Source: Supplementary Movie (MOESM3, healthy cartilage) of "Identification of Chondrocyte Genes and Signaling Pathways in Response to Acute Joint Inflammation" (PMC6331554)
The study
The authors culture cartilage explants from the femoral condyle of young (3–6 months old) bovine knee joints with or without the inflammatory cytokine IL-1β, and compare gene expression, matrix content, mechanics, cell volume and calcium signaling of the chondrocytes, which stay in place in their matrix.

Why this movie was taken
It is the untreated control example for the calcium recordings; a separate video shows an IL-1β-treated explant. Explants were cut in half axially, loaded for 40 min with the calcium dye Fluo-8 AM (green, brighter when intracellular calcium rises) and imaged on a confocal microscope, in the centre of the cut face. No stimulus is described; the recordings are of spontaneous activity. Single panel. The original recordings had one image every 1.5 s for 15 min; this file has only 59 frames, about 43 of them distinct, so its real frame interval and the time span it covers are unsure. No clock or scale bar is printed in the frames shown.

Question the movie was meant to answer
Does calcium in chondrocytes of untreated cartilage change over time without a stimulus, and if so in which cells, how often and how strongly?

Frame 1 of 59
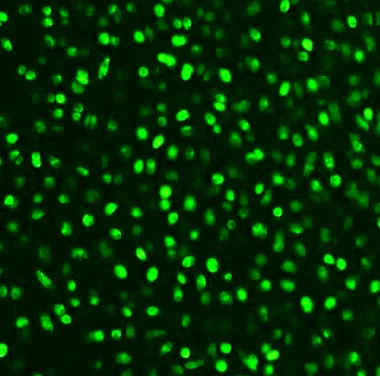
Chondrocytes, the resident cells of cartilage, lie here in their native matrix, a hydrated network of mainly type II collagen and aggrecan that they build and maintain. Without blood vessels or nerves, they rely on diffusing signals and on mechanical and osmotic cues, many of which are relayed by calcium. In other work, calcium enters chondrocytes through channels such as TRPV4, or leaves the endoplasmic reticulum through IP3 receptors, often after ATP acts on purinergic receptors; pumps then restore the low resting level. The recording asks whether untreated cells run such cycles spontaneously, giving a baseline for IL-1β.

The cells sit singly or in close pairs and short groups, probably daughters of recent divisions in this young tissue, while dark matrix separates most of them. Their retained Fluo-8 indicates that many have active esterases and intact membranes. Fluo-8 signal differs widely between cells, even neighbours, but one frame cannot show which are signaling: a bright cell may have high calcium or simply more dye, and many dim, blurred cells probably lie out of focus. One small cell has a bright rim and dim centre, perhaps from uneven dye distribution. Only a rise and fall within the same cell will reveal a calcium transient.

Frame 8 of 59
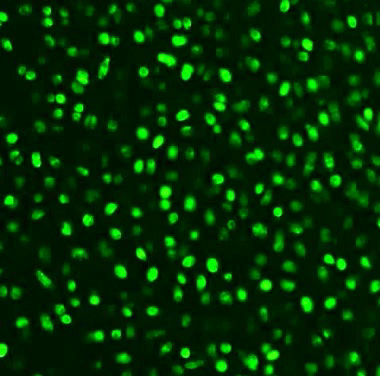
A few chondrocytes are signaling with no stimulus, while most hold steady. In at least four scattered cells Fluo-8 brightens across the cell body without any shift in position, and their neighbours stay steady. Dye loading or a focus drift would not pick out single cells this way, so cytosolic calcium has probably risen in each. At least two of them were already bright at frame 7. Frames 1 to 6 are essentially one image, so the still opening does not show that the tissue was at rest, and the speed of these first rises is unknown.

The responders lie far apart, and one brightens while its close partner barely changes, so no wave is passing between cells here. That favours a trigger within each cell, perhaps IP3-driven store release or brief channel opening, though very local ATP remains possible; the dye cannot distinguish these sources. One cell near the centre has dimmed somewhat, possibly recovering from an earlier rise. None of the brightened cells has yet fallen back, so complete transients are still unproven.

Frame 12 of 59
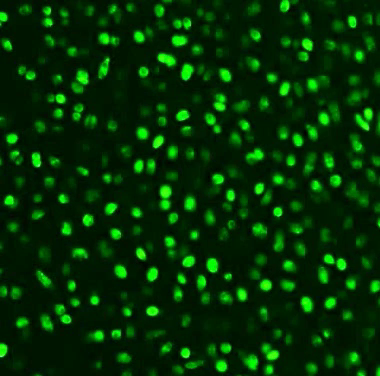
Chondrocytes are now clearing calcium as well as raising it, and one completes the first whole transient. This dim cell near a close, steady pair was bright at frames 7 and 8, drops by frame 9 to the level it had before the rise, and stays there. Such a return fits channel closure with removal by SERCA into the endoplasmic reticulum and by plasma-membrane pumps or exchangers. Bleaching or focus drift would be unlikely to single it out. Another cell that brightened at frame 8 instead loses its signal in steps through frame 12, so clearance runs at different speeds in different cells.

Meanwhile an elongated cell beside a steady partner and an isolated oval cell brighten at frame 9 and are still high at frame 12, and several others rise only by frames 11 to 12. A further cell jumps at frame 9, holds through frame 11 and has given up over a third of its rise by frame 12. Onset and duration thus differ between cells, probably reflecting different IP3 levels, store filling or channel activity. The scattered timing still shows no wave passing between neighbours.

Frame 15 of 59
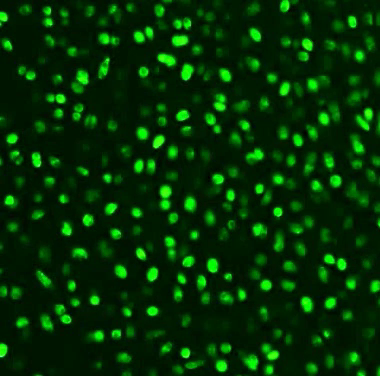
Chondrocytes can fire again soon after recovering: the dim cell beyond a close bright pair, which completed a transient by frame 9, runs a second one here. It brightens abruptly by frame 13, is slightly lower at frame 14 and is down to its resting level by frame 15. Its stores and channels must therefore be ready again within a few frames. A small isolated cell on the opposite side of the tissue also completes a cycle in the same frames, rising at frame 13 and falling in two steps by frame 15, as expected if a brief burst of channel opening, from stores or across the membrane, is followed by slower pumping. The duration in seconds is unknown because the frame interval is unsure.

Other cells are in different phases. A cell beside a steadily bright partner jumps by frame 13 and is still high at frame 15, so its calcium source probably stays open longer. A small cell near an uneven, in-focus neighbour rises at about frame 14, and others rise later, while several earlier bright cells decline, some gradually. Most cells remain steady, and active cells still do not recruit their neighbours in sequence, again favouring cell-autonomous triggers, though local ATP is not excluded.

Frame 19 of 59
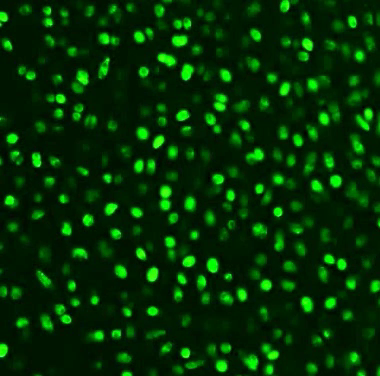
Chondrocytes keep running calcium cycles out of step, so this tissue's signaling continues as brief turns taken by different cells. In a closely stacked pair near the middle of the tissue, Fluo-8 in one cell rises by frame 16, stays high through frame 18 and falls by frame 19 while its partner stays dim. That plateau probably reflects calcium entry or store release briefly balancing pump removal, until the channels close. Elsewhere, a small cell beside a steadily bright partner dims by frame 19, another sign of calcium clearance.

New rises replace these declines. An isolated, elongated dim cell brightens along its whole length, and three cells some distance apart brighten together at frame 19. Their near-simultaneous onset could come from shared ATP or a mechanical cue, but chondrocytes lying between them stay steady, so chance overlap of independent triggers is at least as likely. Most cells remain quiet, and no wave spreads.

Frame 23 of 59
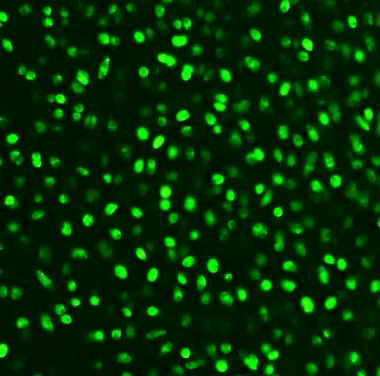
Calcium transients continue, and at least one is a repeat. The small isolated chondrocyte that cycled at frames 13 to 15 fires again, jumping at frame 20 and losing most of that rise by frame 21, a very short pulse. A dimmer cell in another region, resting until now, makes one of the strongest rises so far: its Fluo-8 signal more than doubles between frames 20 and 21 and is about two-thirds recovered by frame 23. Frames 21 and 22 look nearly identical and may repeat one image, so its plateau is uncertain. Channels in these cells probably opened briefly and closed, letting pumps clear the calcium. Two close neighbours elsewhere show opposite phases: one declines after frame 19, while the other rises at frame 21 and stays elevated. Falling and rising side by side argues against dye loading or focus, and suggests that each cell has its own release and recovery timing.

A looser group nearby tests that independence. One cell brightens by about frame 21, then two others near it brighten at frame 23, while a bright neighbour dims slightly. Diffusing ATP could link such onsets, but other cells around them stay steady, so chance timing remains plausible. An elongated cell farther away also rises at frame 23. Most chondrocytes still keep steady calcium.

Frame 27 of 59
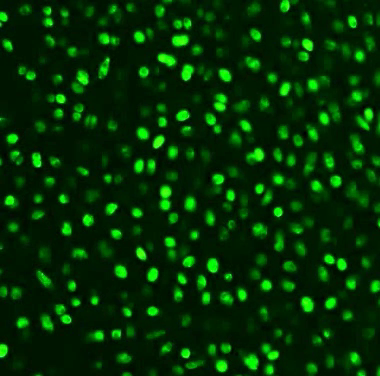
Calcium transients continue in single chondrocytes, and the small isolated cell that fired at frames 13 and 20 now completes a third, rising strongly by frame 25 and returning close to rest by frame 27. Repeats in one cell while its neighbours stay quiet suggest that excitability belongs to the cell, perhaps through its IP3 supply or receptor sensitivity. One oval cell in an open stretch of matrix brightens at frame 24, holds through about frame 26 and has lost about two-thirds of its rise by frame 27. Channel closure, with pumping continuing, would explain both falls.

Three cells lying near one another, all bright at frame 23, dim at about frame 25 while adjacent cells stay steady, which argues against a focus change. Their shared fall could mean that a local cue such as ATP has waned, but similar-length transients overlapping by chance would look the same. An elongated cell elsewhere also dims.

Meanwhile, one member of a tight pair rises at about frame 25 without its partner, and several scattered cells are newly bright by frame 27. Signaling therefore persists without a visible wave, and most cells remain at steady calcium.

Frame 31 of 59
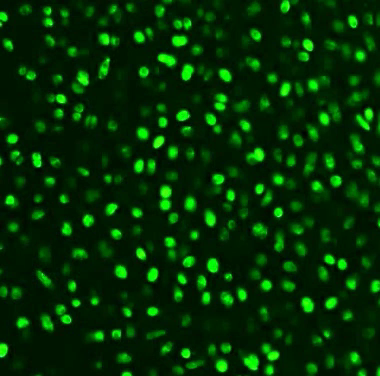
Chondrocytes still take unsynchronized turns at signaling, and one shows that an intermediate Fluo-8 level need not be rest. This oval cell, the one that rose strongly at frame 21, starts at moderate signal beside a nearly steady neighbour, brightens by frame 29, then falls by frame 31 to well below where it began. Its calcium had thus not returned to rest before this new pulse. Two other cells, bright at frame 28, fall at frame 29 and are bright again at frame 31, so a fresh release can follow soon after clearance. Frames 29 and 30 look nearly identical and may repeat one image, so plateau lengths are uncertain.

Elsewhere, a cell drops abruptly between frames 28 and 29 and stays low, consistent with channel closure and calcium clearance. An elongated member of a pair brightens by frame 29 and has only partly faded by frame 31; a separate slender cell brightens less and loses most of it. Nearer the tissue centre, an oval cell rises sharply only at frame 31. These widely separated changes, amid mostly steady cells, again favour local triggers over a spreading wave.

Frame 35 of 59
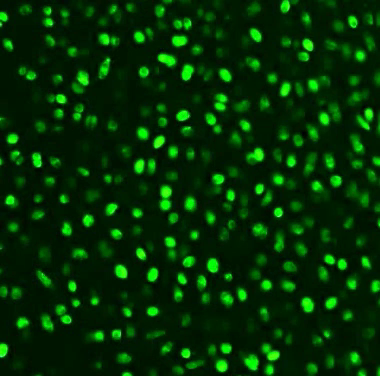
The oval chondrocyte near the tissue centre that rose sharply at frame 31 now completes its transient, dimming in steps through frames 32 and 33 to a much lower level by frame 35. This fast rise and slower decay again fits a brief channel opening, followed by SERCA and plasma-membrane pumps working at their own pace. A small bright-rimmed cell clears faster, losing its frame 31 rise by frame 32. Two other cells run weaker cycles: each brightens at frame 32, is already falling at frame 33 and is near its starting level by frame 35.

Beyond a steadily bright pair, the cell that fired at frames 7 and 13 signals a third time, but differently: it climbs in two steps at frames 32 and 33 and is still well raised at frame 35. Its earlier pulses ended within two or three frames, so transient length is not fixed even within one cell, perhaps because entry or store release lasts longer this time. The elongated pair member that rose by frame 29 has now faded, while several scattered cells have newly brightened. Amplitude also appears to vary between cells, although uneven dye loading limits comparison. Most cells stay steady, with no wave.

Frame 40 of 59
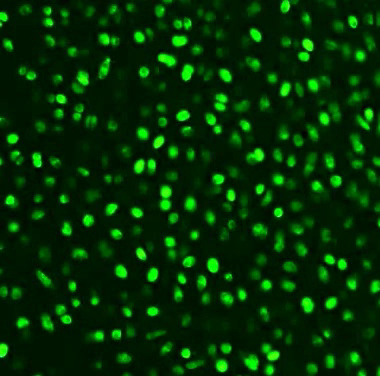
Chondrocytes keep completing short calcium cycles, and two widely separated cells now show nearly matching ones. The small cell with a bright rim that fired at frame 31 and a slender, dim cell far from it both brighten at frames 37 to 38 and are back near rest by frames 39 to 40. Both had brightened before, in the frames around 27 to 31, so the same cells return to signaling after a pause. Brief channel opening followed by pumping fits both; with so many quiet cells between them, their shared timing is probably chance.

Other cells clear calcium more slowly. The dimmer member of a close pair jumps at frame 36 beside its steadily bright partner, starts to fall by frame 39 and at frame 40 still keeps about half of its rise, so continuing entry or release probably offsets part of the removal. In another neighbouring pair, one cell dims at about frame 39 as the other brightens. That could be a relay, by ATP for example, but a single coincidence cannot show one.

A cell on the opposite side of the tissue loses most of its signal by frame 40, while most chondrocytes stay steady and no wave spreads.

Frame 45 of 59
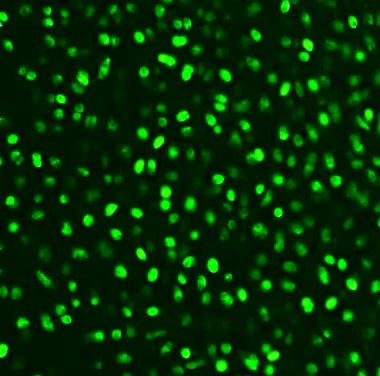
Chondrocyte signaling continues sparsely in this interval, with a few new calcium rises and a few recoveries. One oval cell below a steadily bright pair brightens at about frame 43 and is still high at frame 45, so calcium entry or store release probably still offsets pumping there. A longer cell close to it brightens only by frame 45. ATP released by the first could have triggered the second, but the pair beside them stays steady, so this ordered onset is only weak evidence for a relay. A third cell, far from both, also rises at frame 45, which favours independent triggers.

Elsewhere, an isolated oval cell falls by frame 41 and remains dimmer, consistent with channel closure and calcium removal, and another cell on the opposite side of the tissue has faded by frame 45. None of the new rises has yet returned to its starting level, and most chondrocytes hold steady calcium.

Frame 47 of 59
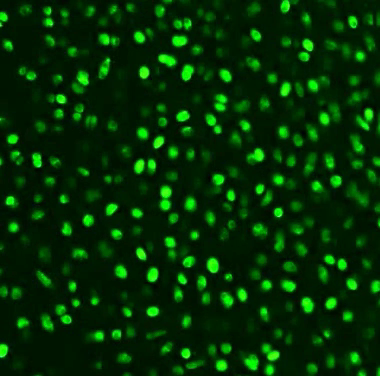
Chondrocytes are again switching between calcium release and recovery, with several cells changing at frame 47 while most hold steady. The longer cell beside a steadily bright pair, which rose by frame 45, has already dimmed, so its transient was brief. The oval cell near it, which rose earlier, is only partly down. Their different durations fit separate channel closure and pumping in each cell, although their close timing still leaves a local cue such as ATP possible.

New rises appear far apart. An isolated cell with a bright rim fills with strong Fluo-8 signal across its body, an oval cell brightens beside a dim neighbour that does not respond, and a faint, isolated cell near the tissue's lower edge also rises. Frames 45 and 46 look nearly identical and may repeat one image, so these onsets cannot be ordered, and their apparent synchrony is not evidence of a shared trigger. No wave is visible.

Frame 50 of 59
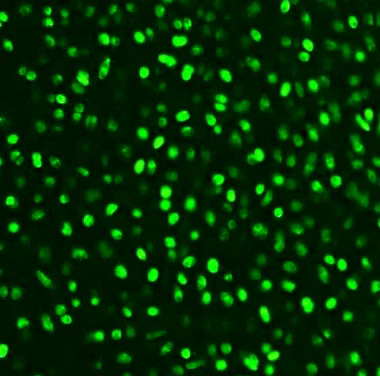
Chondrocytes show both slow and abrupt calcium changes here, so the balance between calcium supply and removal shifts at a different pace in each cell. One elongated cell in the lower part of the tissue brightens modestly by frame 48 and strongly by frame 50, suggesting that calcium builds up in steps, perhaps as store release feeds further release. The small bright-rimmed cell that fired at frames 31 and 37 signals again, bright by frame 48 and back to rest at frame 50. Two other cells, one just below a tight bright pair and one below a steady elongated neighbour, stay dim through frame 49 and jump only at frame 50, while those neighbours do not respond.

The faint, isolated cell near the lower edge that rose at frame 47 stays bright through frame 49 and is almost dark at frame 50, below its level before the rise. Its brightness was therefore mostly raised calcium, unless the sudden loss means that a cell near the cut face leaked its dye; one drop cannot tell clearance from membrane damage. Several others dim more mildly. Frames 48 and 49 look nearly identical and may repeat one image, so changes grouped at frame 50 need not be synchronous. Most cells stay steady, and no wave spreads.

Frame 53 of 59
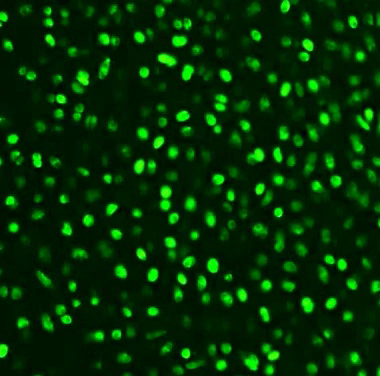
Chondrocytes keep switching between calcium supply and removal, and two widely separated cells run complete short transients. An isolated oval cell in the upper part of the tissue and another low in the tissue both brighten at frame 51 and are back at their starting Fluo-8 level by frame 53, which fits brief channel opening followed by pumping. A cell in the lower centre also brightens at frame 51 but has only partly faded by frame 53, so its calcium is probably cleared more slowly or its channels close later.

Another cell close by, which had jumped at frame 50, drops at frame 51 and stays low, one of the shortest pulses seen. A bright oval cell nearer the middle holds until frame 52 and then drops. New rises appear at frame 53 in several separate cells, including an oval cell in the tissue centre. The strongest is in a slender cell near a steady bright pair, the same one that fired at frames 21 and 29, and its signal more than doubles. Repeated large rises in one cell suggest lasting sensitivity rather than a passing local cue. Frames 51 and 52 look nearly identical and may repeat one image, so durations are uncertain. Most cells stay steady, and no wave spreads.

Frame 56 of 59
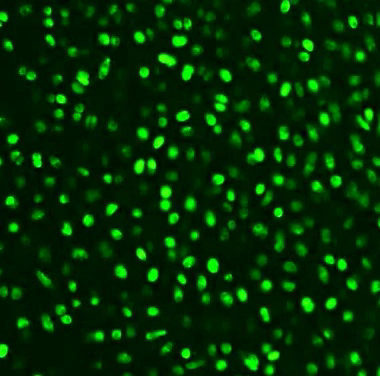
Chondrocytes switch calcium up in a few cells and clear it in others. Frames 53 and 54, and likewise 55 and 56, look nearly identical and may be repeats, so this stretch holds only one fresh look at the tissue; few changes need not mean that signaling is ending, and their order cannot be read. The clearest onset is in the thin, elongated cell in the lower tissue: dim through frame 54, it brightens along its whole length at frame 55 and stays high at frame 56, so entry or store release probably now outpaces pumping. It had brightened briefly at frame 37, making it another repeated responder. One member of a close pair left of the tissue centre also jumps at frame 55, while its already bright partner barely changes, another sign that even adjacent cells need not recruit each other.

The slender cell near a steadily bright pair that rose at frame 53 has lost about two-fifths of that rise by frame 55 but remains well above rest, so clearance has started without finishing. A small oval cell in the lower centre also weakens. Most cells stay steady, without a wave.

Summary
Chondrocytes in untreated cartilage run brief calcium cycles while most of their neighbours rest. Fluo-8 rises in scattered cells by frames 7–8. The first whole transient spans frames 7–9, and the same cell fires again at frames 13–15, 32–37 and 50. Many others follow, for example at frames 20–23, 24–27, 31–35, 37–39 and 50–53. In sharply rising cells the rise usually takes one distinct image and recovery about three, as expected if channels open briefly and SERCA and plasma-membrane pumps then clear the calcium. That mechanism comes from other work; this dye cannot separate store release from entry. Length varies between cells and within one cell, from a single image to many. New onsets continue to frame 55, the last distinct image, so activity persists. No wave crosses the tissue, and near neighbours do not rise in sequence more often than chance. Cells a few cell spacings apart do rise together somewhat more often than chance, so a weak shared cue such as ATP stays possible, but triggers seem mostly local to each cell. Times are in frames because the real interval is unsure.

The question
The movie answers partly. Calcium clearly changes without a described stimulus: single cells rise and fall in place while neighbours hold steady. Few cells change at any moment, but over the clip roughly a third (about 75 to 95 of some 260 outlined cells, depending on the threshold) show a sudden rise, single or paired, round or elongated, in every part of the field. In situ human cartilage recorded for 15 min had peaks in about 32% of middle-zone and 47% of deep-zone cells, with a stricter criterion (PMC5719003). About 58 cells complete at least one transient and about 22 complete two or more, at most four. A rate per minute cannot be given, because the interval is unsure, frames repeat (frames 1–6 and 55–59 are nearly still) and transients shorter than the sampling may be missed. A typical sharp rise is about 1.5-fold in one distinct image, the largest about threefold. Without calibration, uneven dye loading prevents comparing calcium between cells, and the brightest cells approach the display ceiling, so rises there could be hidden. This control alone cannot show an IL-1β effect.

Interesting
First, signaling concentrates in repeat responders. One small isolated cell fires at frames 13, 20 and 25 and then stays quiet; a bright-rimmed cell fires by frame 27 and at 31, 37 and 48; the thin, elongated cell in the lower tissue brightens at frames 37 and 55, more weakly at 19 and 29. Such cells may have sensitive IP3 receptors or fuller stores. I am confident of the repeats, not of their cause; tracking every cell in the full-rate recording, with store depletion or calcium-free medium, would test it.

Second, close pairs, probably sister cells, do not share transients: in 16 close pairs with an active member, none of 29 sudden rises coincided, and in only two pairs were both members active. Human tissue did show calcium peaks propagating between cells of one chondron (PMC5719003), so coupling may differ with age, species or zone, or a partner may lie out of focus here. I am fairly sure of the pattern, less of its cause. Cross-correlating paired and distant cells, with apyrase to degrade ATP, would test it.

Third, a cell in the upper tissue with a bright rim and dim centre through frame 46 fills with signal at frame 47. It nears the display ceiling then, but when it has dimmed at frames 53–56 its centre is still no darker than its rim, so saturation alone is a poor explanation. Calcium may reach its nucleus or another dim compartment, perhaps affecting transcription, but a focus change remains possible. Confidence is low; fast z-stacks with a nuclear-targeted calcium sensor would test it.

